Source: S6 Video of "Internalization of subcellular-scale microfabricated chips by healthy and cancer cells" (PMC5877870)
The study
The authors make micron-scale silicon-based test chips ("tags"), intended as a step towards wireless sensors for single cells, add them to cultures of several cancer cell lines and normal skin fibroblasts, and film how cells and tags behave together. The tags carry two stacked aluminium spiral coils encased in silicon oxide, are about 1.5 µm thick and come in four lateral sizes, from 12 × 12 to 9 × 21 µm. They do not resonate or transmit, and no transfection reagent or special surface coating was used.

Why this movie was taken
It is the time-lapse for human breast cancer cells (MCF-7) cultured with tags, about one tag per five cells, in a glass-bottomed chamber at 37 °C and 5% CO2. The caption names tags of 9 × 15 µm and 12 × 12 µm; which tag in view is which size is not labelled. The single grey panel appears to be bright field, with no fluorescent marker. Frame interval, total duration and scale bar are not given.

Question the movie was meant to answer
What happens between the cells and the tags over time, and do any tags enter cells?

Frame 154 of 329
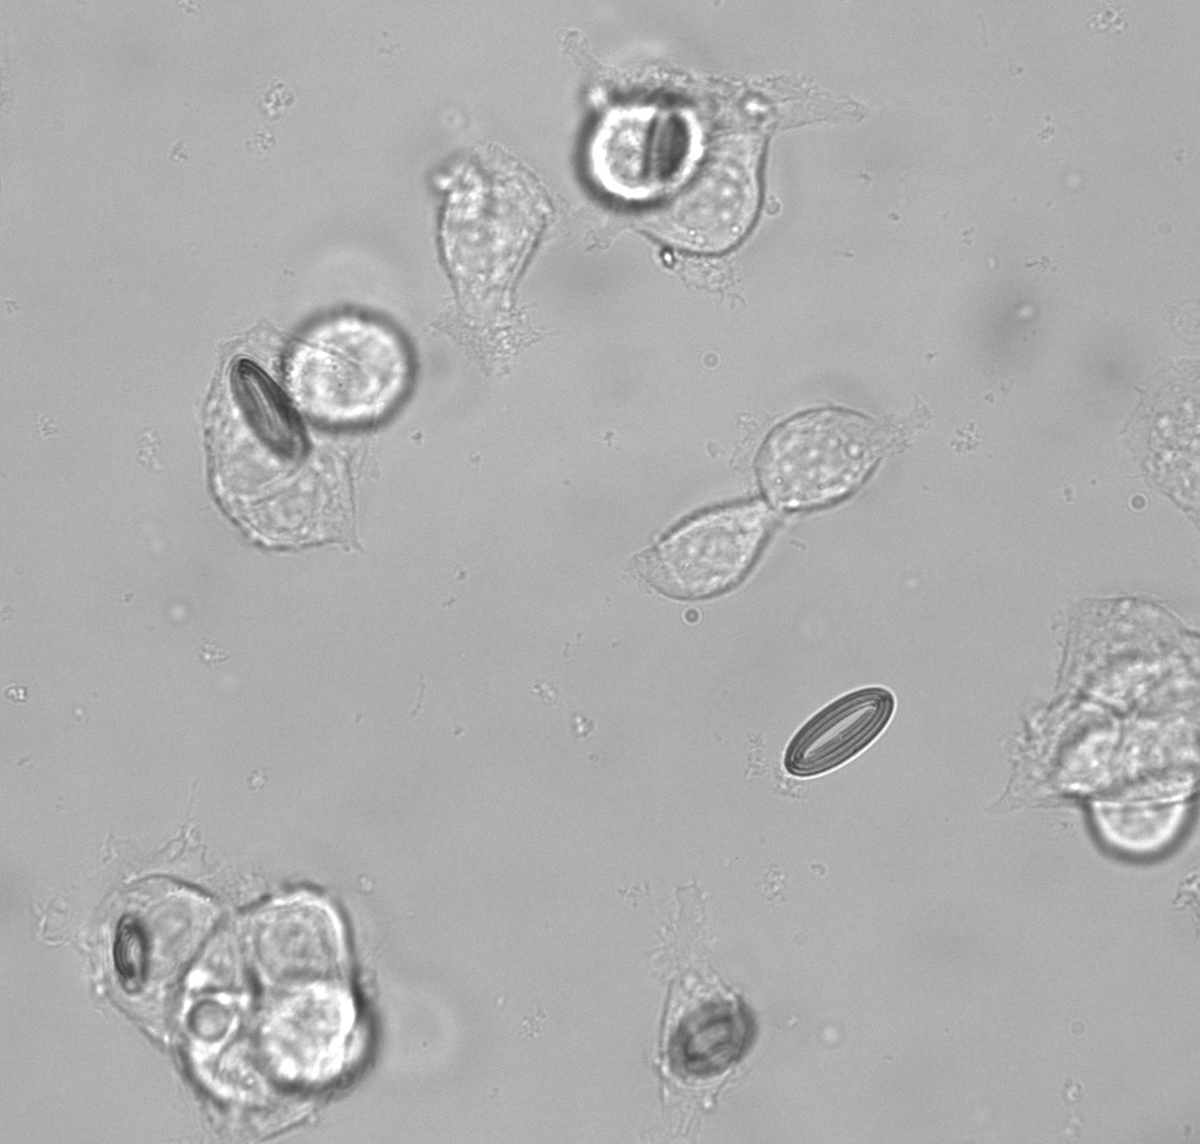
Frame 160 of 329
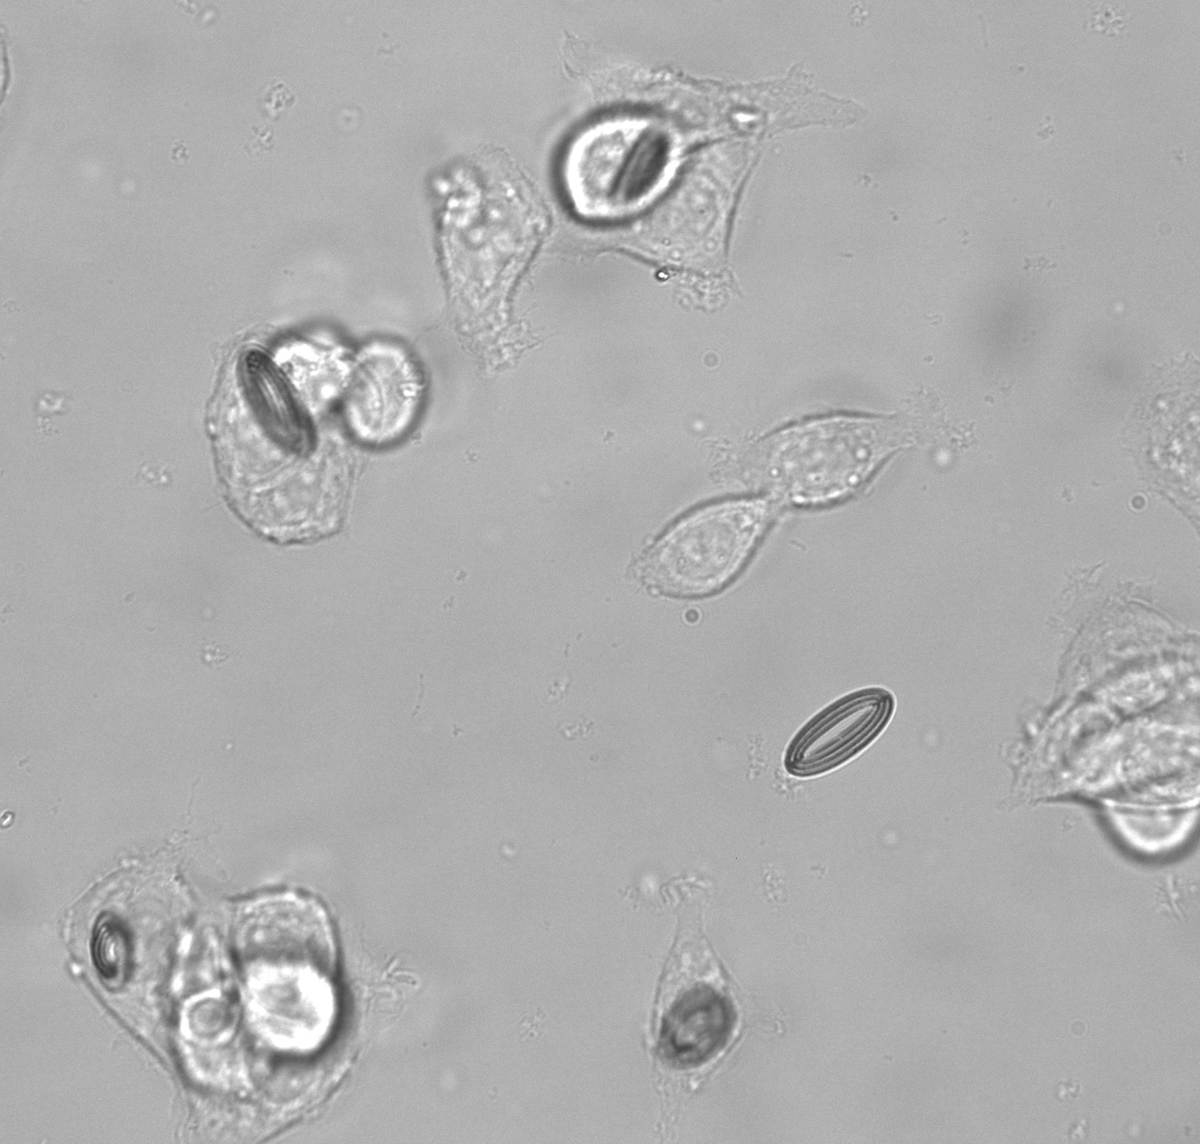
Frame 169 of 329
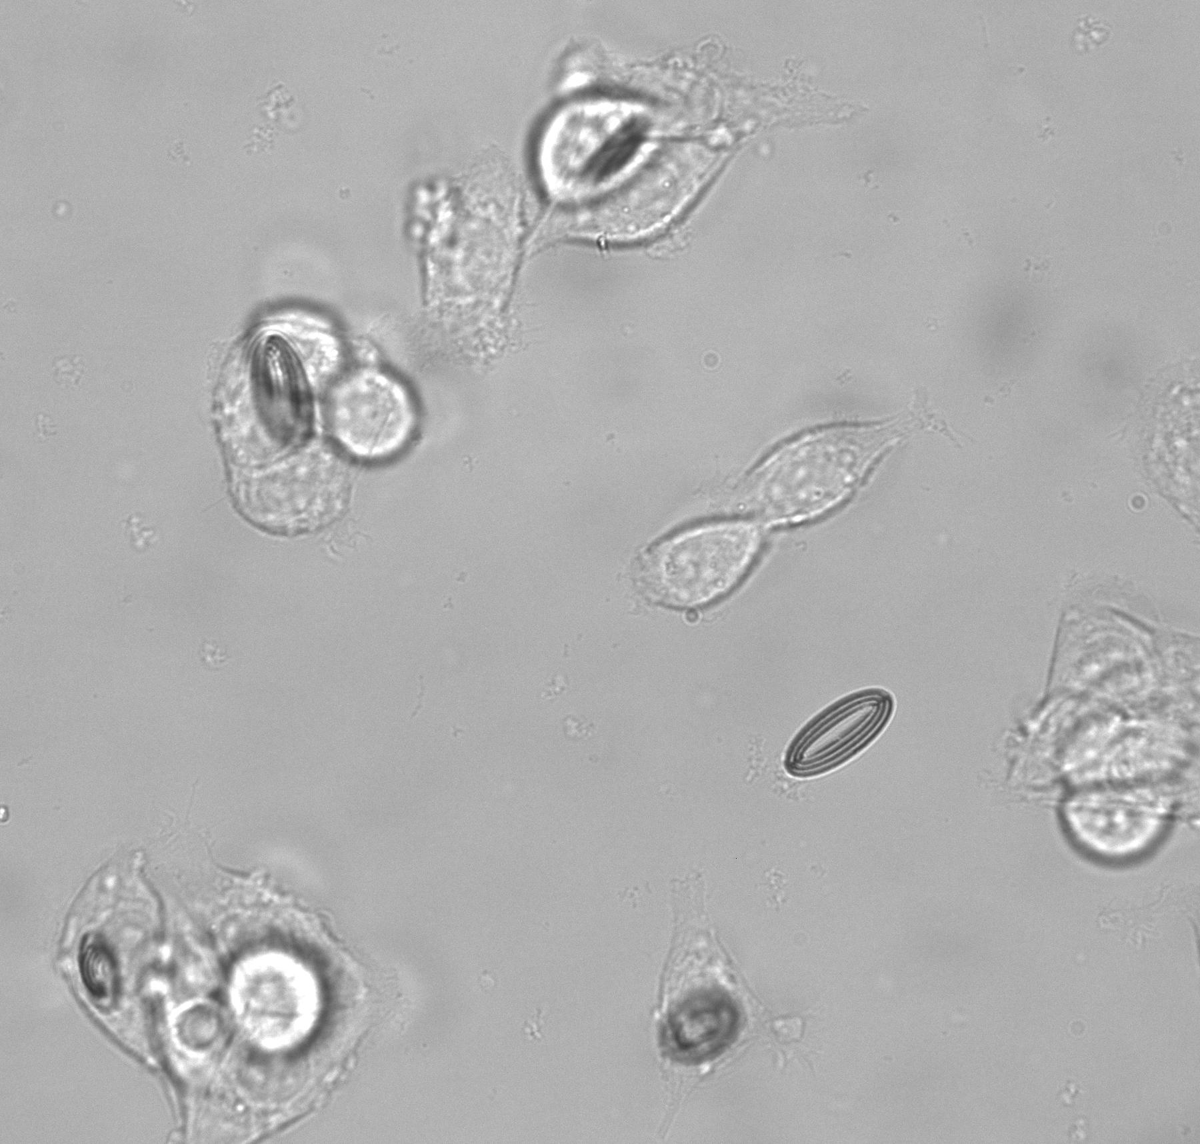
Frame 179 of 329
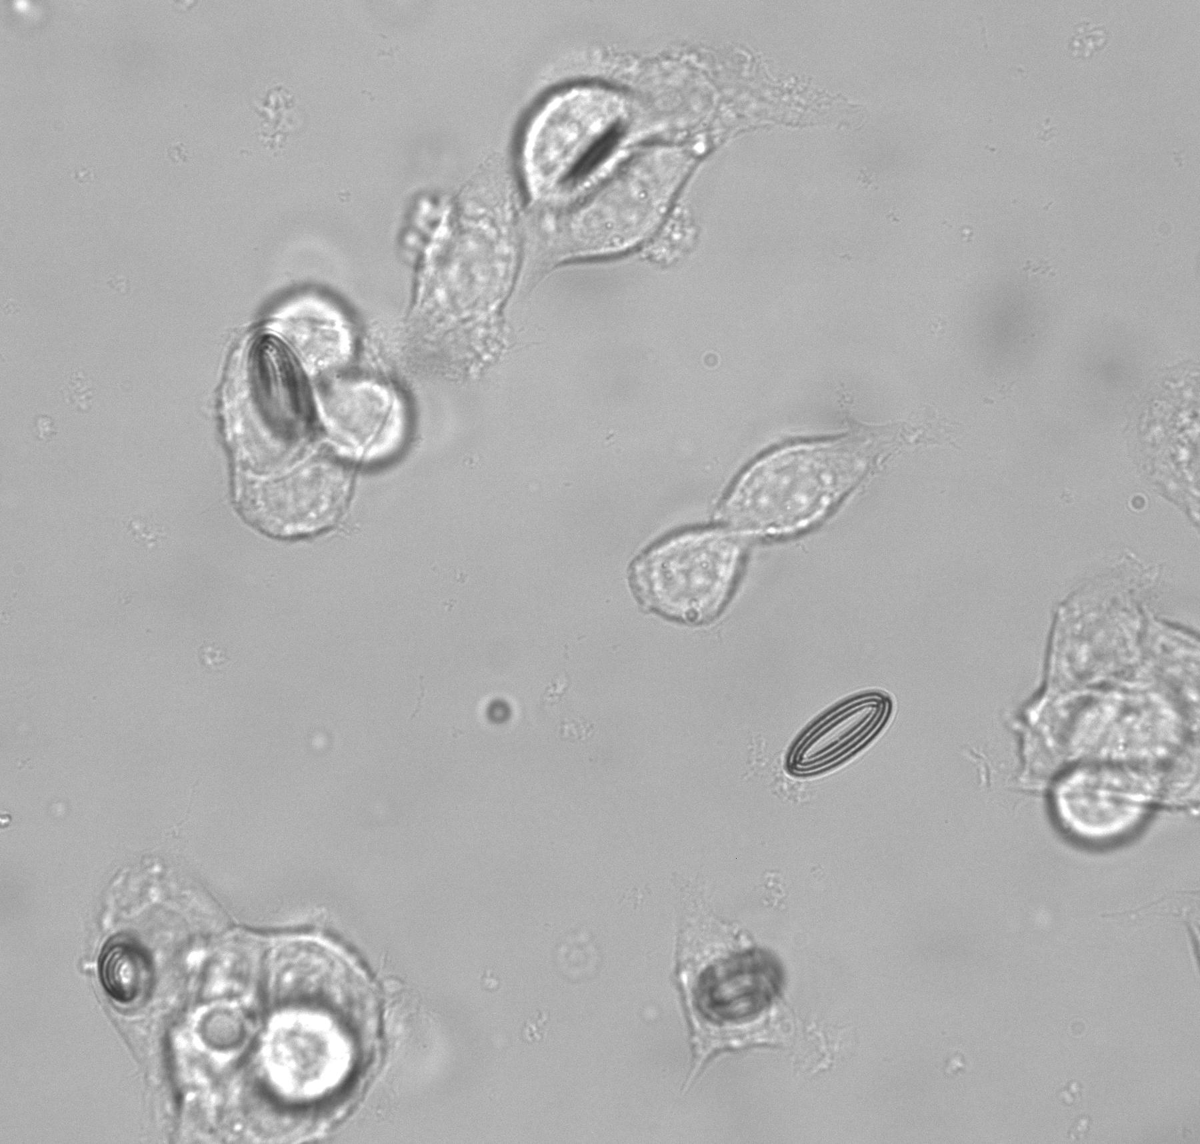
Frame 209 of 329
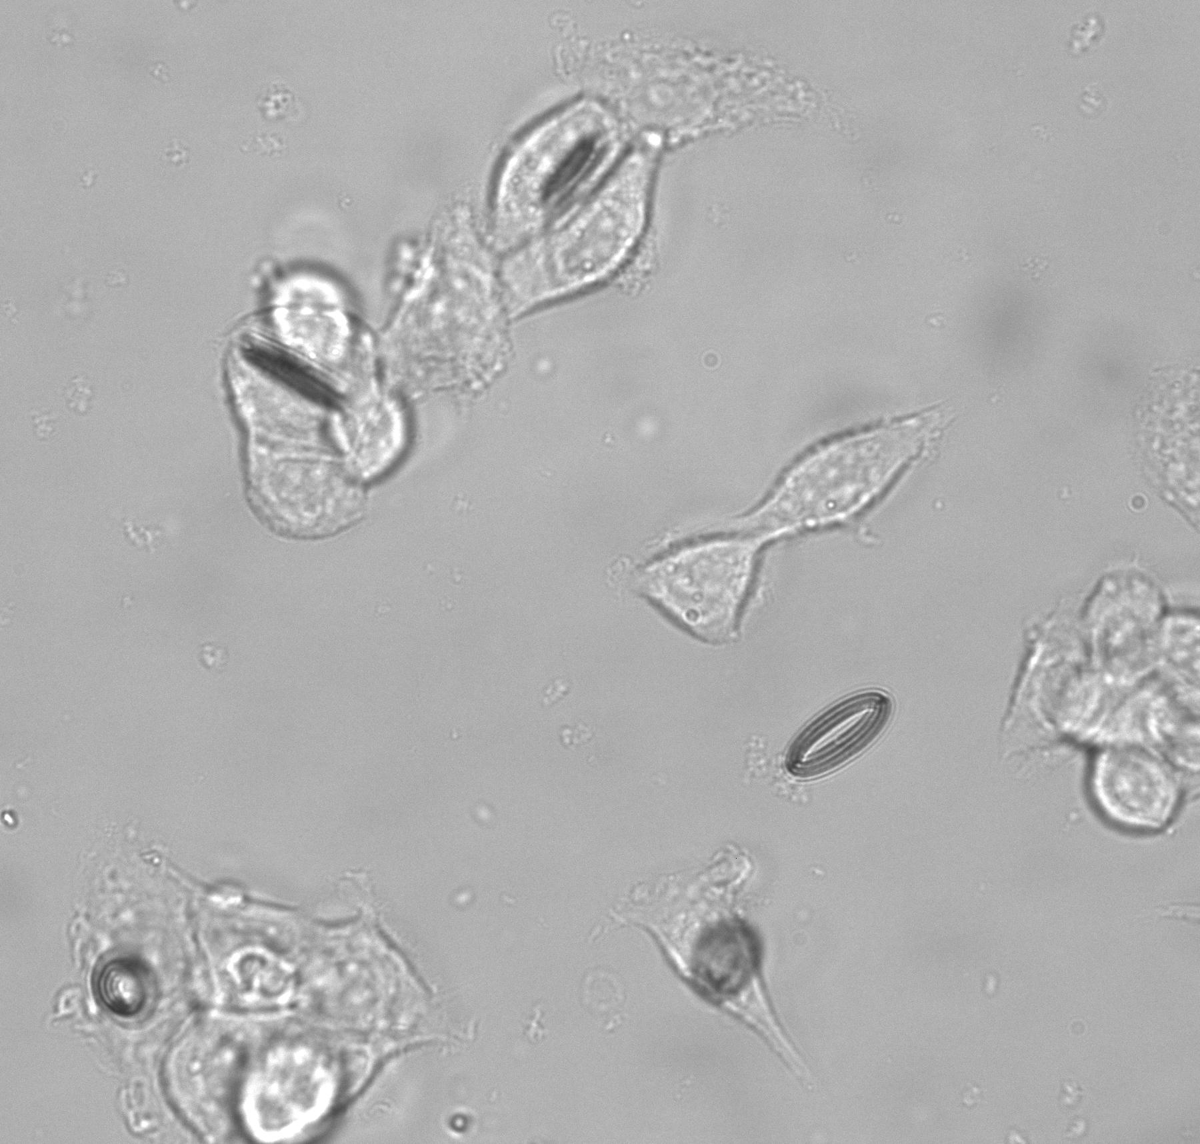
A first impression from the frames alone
The mitotic cell may have rounded and divided on top of a flat neighbour, so its daughters lack glass to spread on. In the close-ups a thin curved line crosses the rounded cell before division. A similar line runs past or through the daughters afterwards, and from about frame 197 it is a clear arc through the lower part of the bright upper daughter. It looks like the edge of a flat neighbouring cell lying under the round ones. The upper daughter stays spherical and bright to the end, while the lower one flattens partly around 207-209 and rounds again. The earlier notes blamed the tag, crowding or light. A daughter resting on a cell rather than on matrix is a more specific explanation, and it predicts sisters that differ in spreading. The overlap is inferred from projection.

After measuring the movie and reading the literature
Newborn cancer cells perched on a flat neighbour
After one breast cancer cell divided, its two daughters overlapped flat neighbouring cells and stayed round to the end of the film, but in companion films daughters that also overlapped neighbours flattened, so overlap alone does not explain the failure to spread.

What could not be tested comes first: a single bright-field plane cannot show which cell lies on top, so 'resting on a neighbour' and 'no glass beneath' are inferences from projection. The test that could be run, whether overlapped daughters fail to spread elsewhere, came out mixed.

An MCF-7 cell at the edge of a clump holding a large upright tag rounds up at about frames 143-150 and splits at 155-156. The reader's line is there. Lines cross the mother before division and the lower daughter afterwards, and a clear arc crosses the upper daughter from about 178 to 318. Outside the sphere the arc continues as the edge of a thin, ruffled sheet. Line and daughter shift against each other but also move partly together (r=0.63), and the contrast test is weak at about 194-214.

The likeliest reading is that a flat neighbour's margin overlaps the round daughters. Lines present before division argue against a daughter's own lamella as the whole story, though after 235 the sheet looks separate from the lower-left cell.

The causal half is weak. Both S6 daughters stay round for about 170 frames, so the sisters do not differ as predicted. Across S6, S7 and S8, 3 of 6 scored daughters with a clear neighbour line stayed round and 3 of 6 flattened. All three that stayed round touched or held a tag, so tag contact fits the counts at least as well as overlap. Against the tag, one S8 tag-bearing division flattened by eye. Of two tag-free pairs in which one sister mainly carried the overlap, one fits (flattening at +76 against +25 frames) and one contradicts (+19 against +28). Overlap may delay spreading in some cases; it is not sufficient to prevent it.

Near frame 318 the arc reaches the sphere's rim, placing the daughter inside the sheet's outline. MCF-7 daughters are known to enter adherent neighbours after mitosis (PMC5505699). Engulfment is not shown here, but its early stages cannot be excluded.

The source paper says nothing on this in the passages read; division serves there as a sign of cell health, and its two MCF-7 figures show uptake and snapshots. Division out of confinement and unequal respreading are in print. What remains is one division, well seen, of a known kind: daughters overlapping neighbours, with a long failure to respread whose cause is open. Confocal sections with membrane labels, and scoring of many tag-free divisions, would settle it.

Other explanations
1. The tag or clumping keeps the daughters round, about 40% as a main cause. For: all 3 of 3 lastingly round scored daughters touch or hold a tag. Against: an S8 tag-bearing division flattens by eye (not scored).
2. Poor health or weak adhesion, about 20%. For: bright spheres with no division seen in the sampled frames ride on the lower cluster for most of the movie. Against: the mother was well spread before division.
3. The arc is the daughter's own lamella, about 15%. For: after about 235 the sheet ruffles and is notched off from the lower-left cell; partial co-motion. Against: similar lines precede division.
4. Retraction fibre, about 10% for the upper arc; likelier for part of the straight line at 146-151. For: a fibre is visible at 143-149. Against: the later arc bounds a sheet for about 140 frames.
5. Early cell-in-cell uptake, about 12%. For: MCF-7 do this at mitosis, and the daughter ends inside the outline. Against: strong halo; no vacuole or crescent host nucleus resolved.
6. Optical artefact: unlikely, since the line continues outside the sphere.
Items 1, 2 and 5 concern cause and 3 and 4 concern the arc, so they do not sum to 100.

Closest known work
Nearest: PMC5505699 (opened, passages): mitotic cells or one daughter enter adherent neighbours, including unperturbed MCF-7. Same: cell line, adherent culture, a daughter associated with a flat neighbour. Differs: engulfment is shown there, not here. What is left as new is only a daughter that stays round over a neighbour without visible engulfment, in one division. PMC7614879 (opened, passages): Ras in MCF10A tilts divisions and makes sisters respread unequally. Differs: Ras-driven, and no underlying neighbour. PMC4696517 (opened, passages): confined MDCK cells rise to divide and daughters return. Differs: pillars, and daughters return. PMC10104879 (not opened; abstract): mitotic cells weaken matrix adhesion and strengthen adhesion to neighbours.

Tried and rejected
First automatic tracking locked on the wrong object; redone with hand keyframes and a ring fit. Whole-movie difference ran out of memory; redone. Background contrast control contaminated. Static-tag drift (about 22 px) and tag-size measurements used crops that cut the tag and are not used. S7 tag-daughter scores after about +60 frames are untrustworthy: they fall below 20 while the cell looks round by eye, so its 'lastingly round' status is by eye. No S6 frame interval was found, so times stay in frames. Which daughter overlaps was judged by eye, unblinded. Divisions free of any neighbour overlap could not be isolated.

